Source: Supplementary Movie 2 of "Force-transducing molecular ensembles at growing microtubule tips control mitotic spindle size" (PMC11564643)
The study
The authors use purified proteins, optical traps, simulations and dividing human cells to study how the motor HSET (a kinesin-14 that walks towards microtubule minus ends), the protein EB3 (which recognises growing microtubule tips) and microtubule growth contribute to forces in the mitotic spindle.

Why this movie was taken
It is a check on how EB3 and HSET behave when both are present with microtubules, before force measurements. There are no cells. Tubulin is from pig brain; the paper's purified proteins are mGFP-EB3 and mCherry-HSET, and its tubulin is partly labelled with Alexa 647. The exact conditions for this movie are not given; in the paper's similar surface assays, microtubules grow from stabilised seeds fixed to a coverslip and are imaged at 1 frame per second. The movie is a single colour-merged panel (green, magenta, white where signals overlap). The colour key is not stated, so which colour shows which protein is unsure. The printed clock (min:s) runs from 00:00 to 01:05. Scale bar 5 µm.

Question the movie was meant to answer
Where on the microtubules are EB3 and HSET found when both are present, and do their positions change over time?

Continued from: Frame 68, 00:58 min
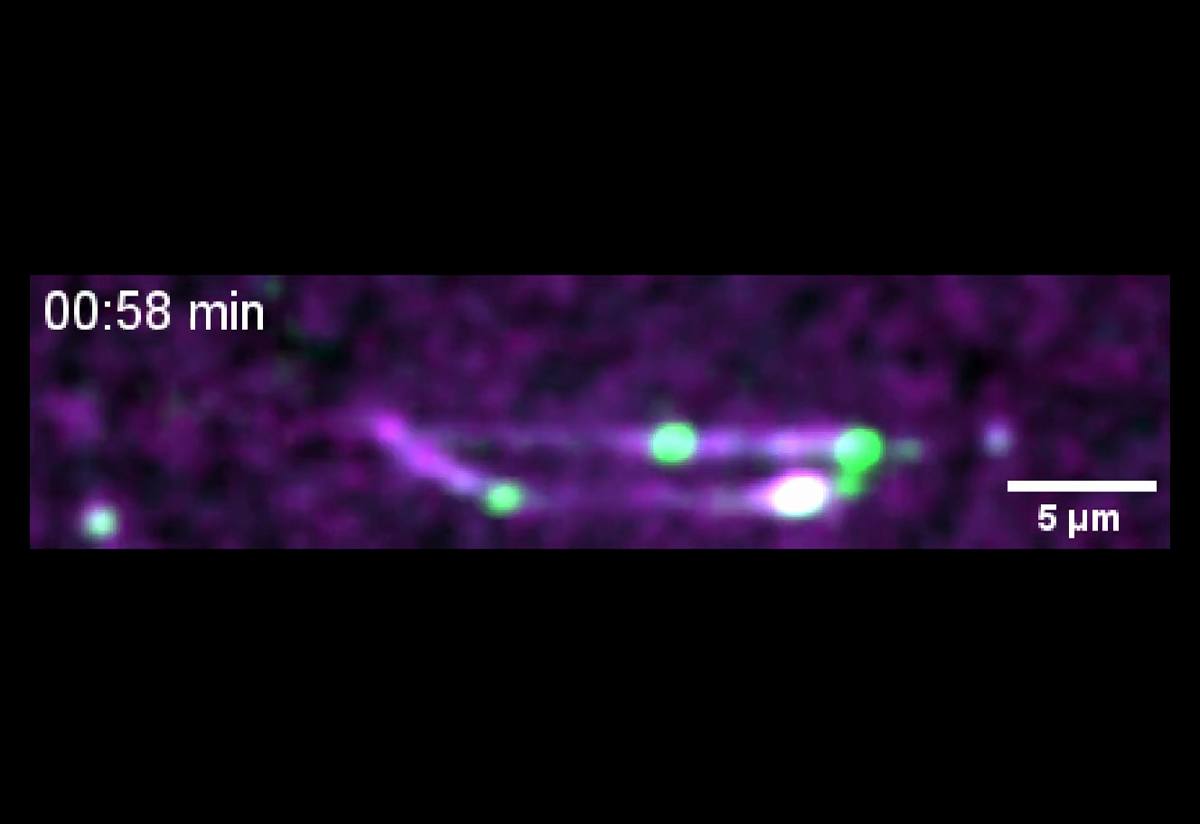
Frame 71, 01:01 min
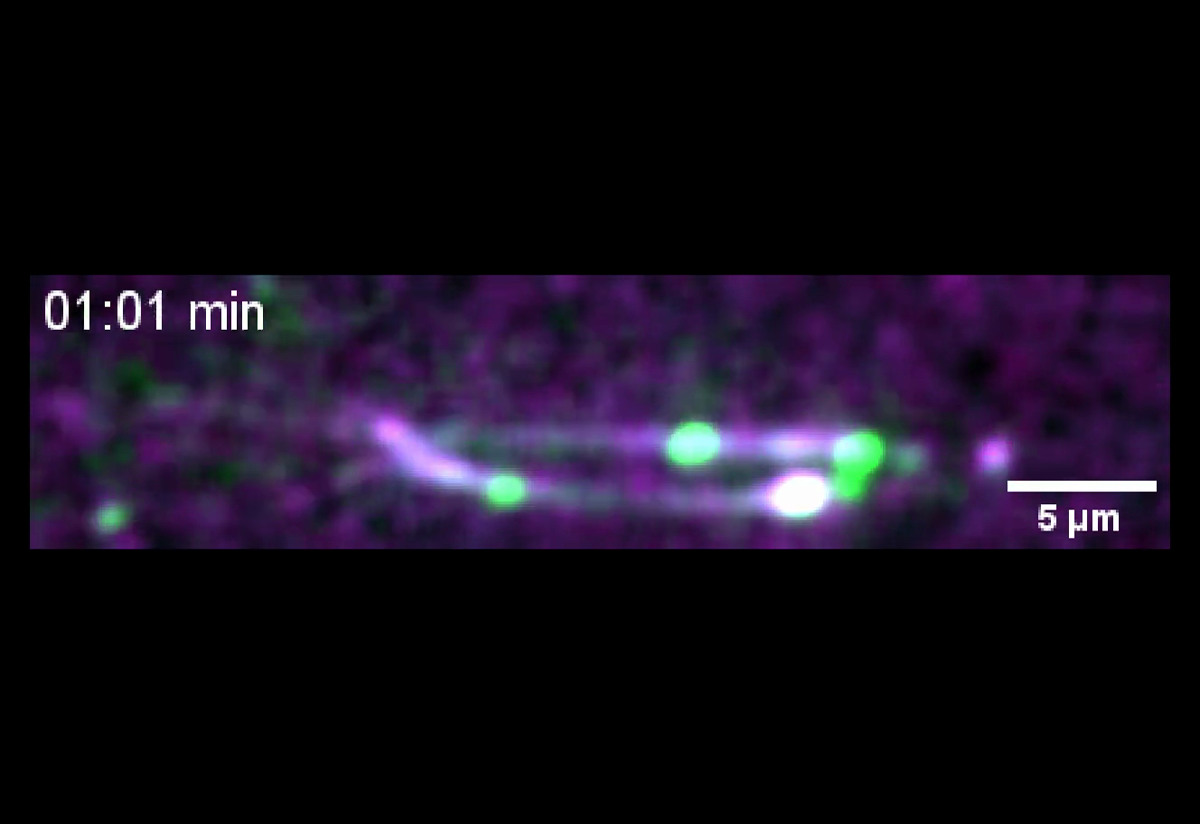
EB3 and HSET now gather together on the oblique microtubule. The bright HSET patch inward of the stalled cluster moves about 0.6 µm further in 3 s (0.2 µm/s), and EB3 signal rises with it, so the lattice there turns pale from 59 s. The heading is still away from that microtubule's lower end, as HSET-driven transport toward a minus end would predict if the lower end is plus.

The large, presumed EB3-rich cluster keeps travelling along the long microtubule with HSET-coated lattice on both sides of it. It gains about 0.7 µm in 3 s in nearly equal steps (just over 0.2 µm/s), so it tolerates this crowding, though the densest HSET zone is still about 3.5 µm ahead.

The smaller cluster moves about 0.3 µm sideways toward the long microtubule, while the neighbouring stuck bodies hold position. The oblique microtubule's lower end curves with it into line with the filament from the mixed body. That segment may be flexing freely, or HSET crosslinks could be drawing the two filaments together.

The HSET-like body beyond the clustered end brightens abruptly at 60 s, then partly dims, again consistent with repeated binding. The small outer cluster reverses inward by about 0.5 µm after 59 s and dims.

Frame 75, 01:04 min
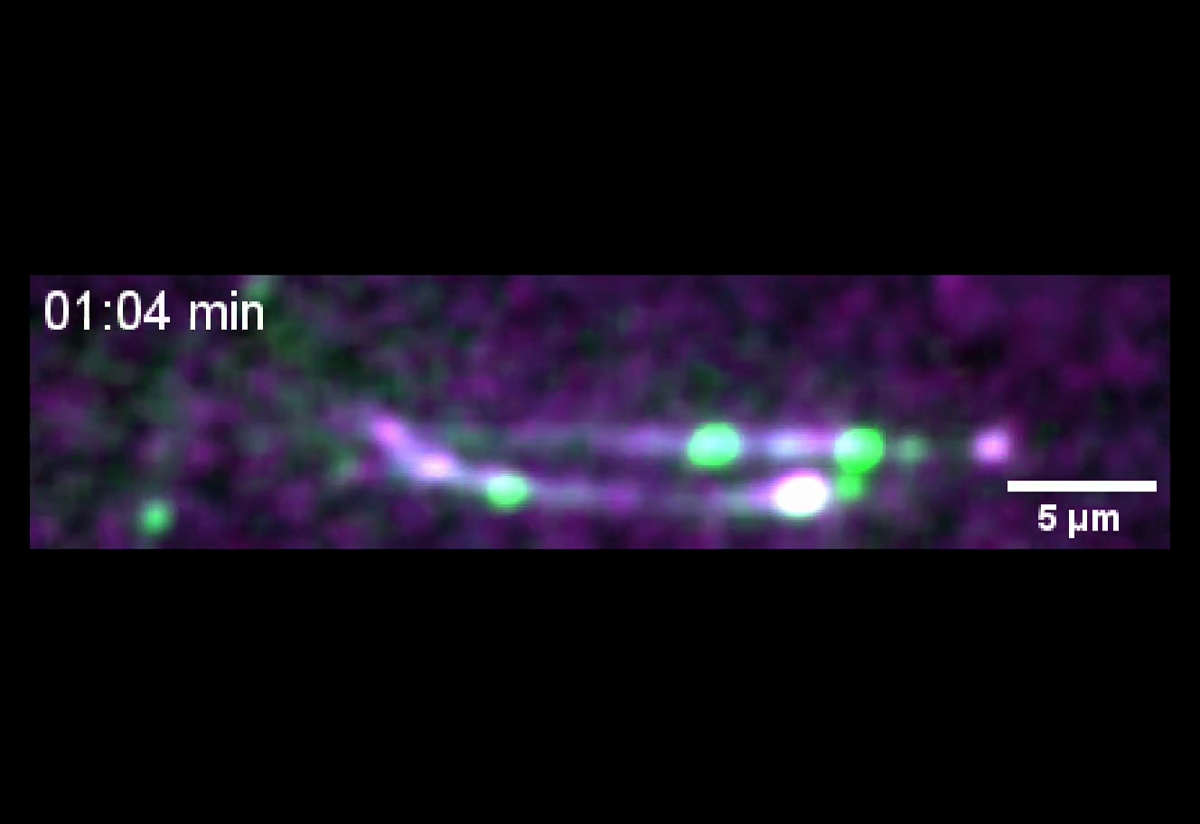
The patch holding both EB3 and HSET on the oblique microtubule slows and sharpens into a distinct inner focus from 62 to 64 s, near the filament's more heavily labelled part. It moved about 2.5 µm inward from the stalled cluster, which stays behind, so this looks like delivery and clustering of both proteins rather than a local flicker. Whether a minus end or a crosslink stops it there is not shown.

The large, presumed EB3-rich cluster keeps travelling along the HSET-coated long microtubule, gaining about 0.7 µm in 3 s (0.24 µm/s) in steps of 0.2-0.3 µm. The densest HSET zone is now roughly 2.5 µm ahead, so the full crowding test has not been reached.

Faint HSET also appears on the segment joining the stalled cluster to the mixed body, in line with the oblique microtubule's bent lower end, so two filaments may now overlap there.

The small outer cluster jumps about 1.3 µm inward by 62 s, then slows abruptly, unlike steady motor transport. At that moment a faint EB3-like streak with an HSET-like spot links it to the long microtubule's weak extension, then largely fades. A flexible filament swinging in and out of view could explain it, but noise remains possible.

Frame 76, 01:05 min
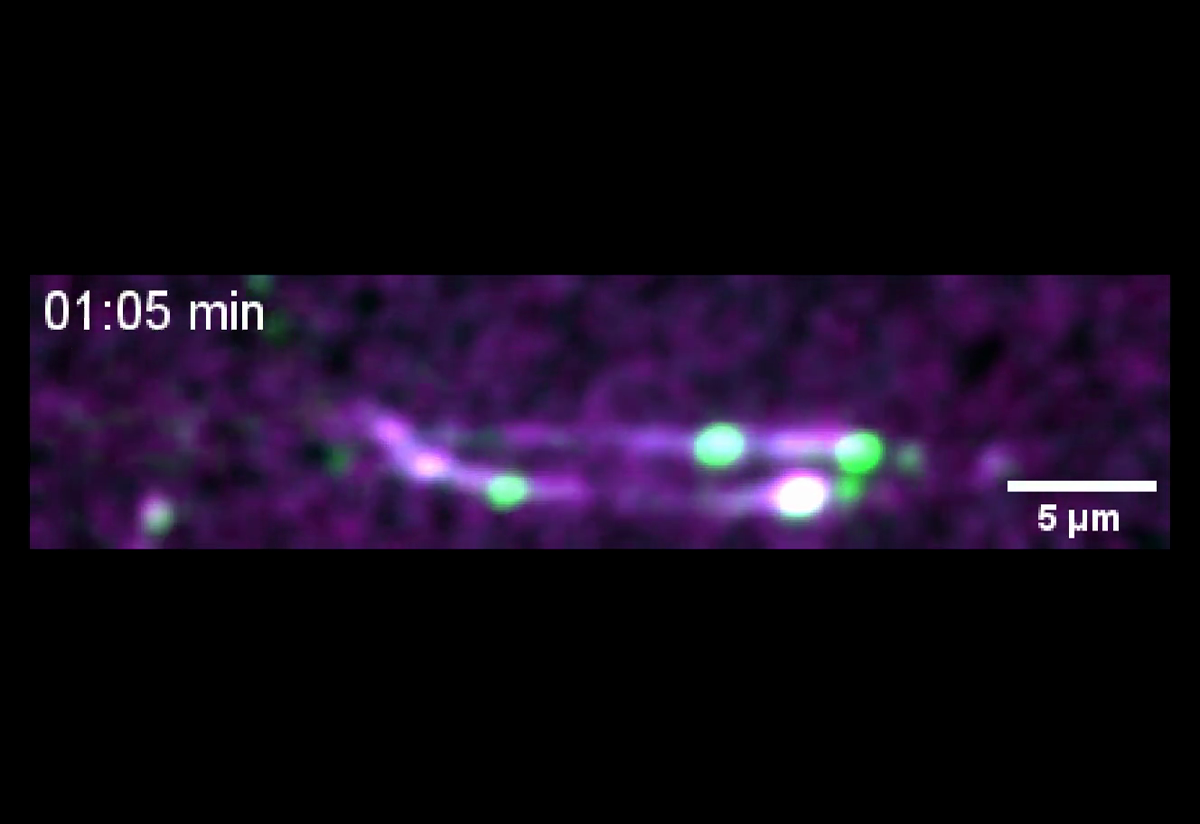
The large, presumed EB3-rich cluster is still moving along the HSET-coated long microtubule as the movie ends, gaining just under 0.2 µm in the last second, within its usual step variation. It never reaches the densest HSET zone, so its arrival at a minus end is not seen.

The inner focus on the oblique microtubule, rich in both labels, and the stalled smaller cluster hold position. HSET brightens along the segment from that cluster toward the mixed body, as if the bent lower end and the neighbouring filament now share HSET.

The HSET-like body beyond the clustered end loses most of its signal within a second while the EB3-like spot beside it persists. Unbinding or movement away from the glass fits this repeated flicker better than gradual bleaching.

The small outer cluster turns pale again while hardly moving, so motion between colour exposures is an unlikely cause. Brief HSET binding is possible, but one frame cannot establish it.

Overall, HSET mostly occupies lattice and EB3 marks a growing tip and discrete clusters, but the two also move together: in a weak focus on the long filament, in a patch on the oblique one and probably in the large cluster, each away from an end that grows or is likely to be plus.

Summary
Microtubules grow by adding tubulin, mainly at the plus end, where EB3 normally binds young lattice. HSET binds lattice and walks toward minus ends. Here, the presumed HSET label coats lattice in uneven patches, while the presumed EB3 label marks one growing tip and several clusters. That tip advances about 5 µm at just over 0.09 µm/s until roughly 57 s, with its signal coming and going, and is then lost. Bodies travel the other way along the same microtubule. A weak focus carrying both labels moves about 2.3 µm at 0.22 µm/s (22 to 32 s) and merges with the densest HSET zone, which is brighter afterwards. A bright EB3-rich cluster appears at 22 s and travels 11 µm at about 0.25 µm/s until the movie ends at 65 s, entering HSET-coated lattice without stopping. On the oblique microtubule, a smaller EB3-rich cluster arrives at 32 s, moves inward, then stalls from about 39 s. From 45 s an HSET focus also moves inward there at about 0.2 µm/s, passes that cluster and gathers EB3. Minus-end transport by HSET explains these runs best, but no minus end was marked.

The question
The movie answers much of it. Both labels are on microtubules from 0 s, mostly in different places: one along lattice, the other at a growing tip (0 and 30 s) and in compact clusters. Positions change. The tip advances (0, 30 and 49 s), the large cluster crosses the long filament (30, 45, 56 and 65 s), a two-label focus runs into the HSET-dense zone (26 and 30 s), and both labels collect in an inner focus on the oblique microtubule (61 and 65 s). So EB3 and HSET share moving sites as well as the mixed body, and the movement is away from the growing tip. The key is not printed, but a label that follows a growing tip is expected for EB3. The authors describe this movie as HSET transporting EB3 to microtubule minus ends. The frames support joint transport in that direction; they do not mark polarity, test ATP or show direct binding, and a weak tubulin signal may add to the lattice coat.

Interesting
1. The large cluster runs one way for over 40 s, and weak HSET signal moves with it even on nearly bare lattice from 37 s. HSET could be carrying EB3 in bulk. Directed motion is certain; HSET on board is likely, because signal spill-over from so bright a body is hard to exclude. Its speed exceeds the 0.15 µm/s reported for HSET-tubulin clusters (PMC6037785) and HSET-driven condensates at under 0.1 µm/s (PMC13159102). Separate channels, polarity-marked microtubules, and trials without HSET or without ATP would test this.

2. The smaller cluster stalls while HSET moves past it, and its microtubule's lower end bends until, by 65 s, it lies nearly in line with the HSET-bearing filament from the mixed body. A link between two filaments could hold the cluster and draw them together. Confidence is low to moderate, because a loose segment could flex by itself. A tubulin channel and tailless HSET, unable to crosslink, would help.

3. The HSET-like body beyond the clustered end brightens and fades repeatedly at one site, weakly at first and strongly from 43 s. Repeated binding to an unseen filament or movement in depth could cause this. The flicker is moderately certain. Faster evanescent-field imaging with labelled tubulin and varied HSET concentrations would separate these.

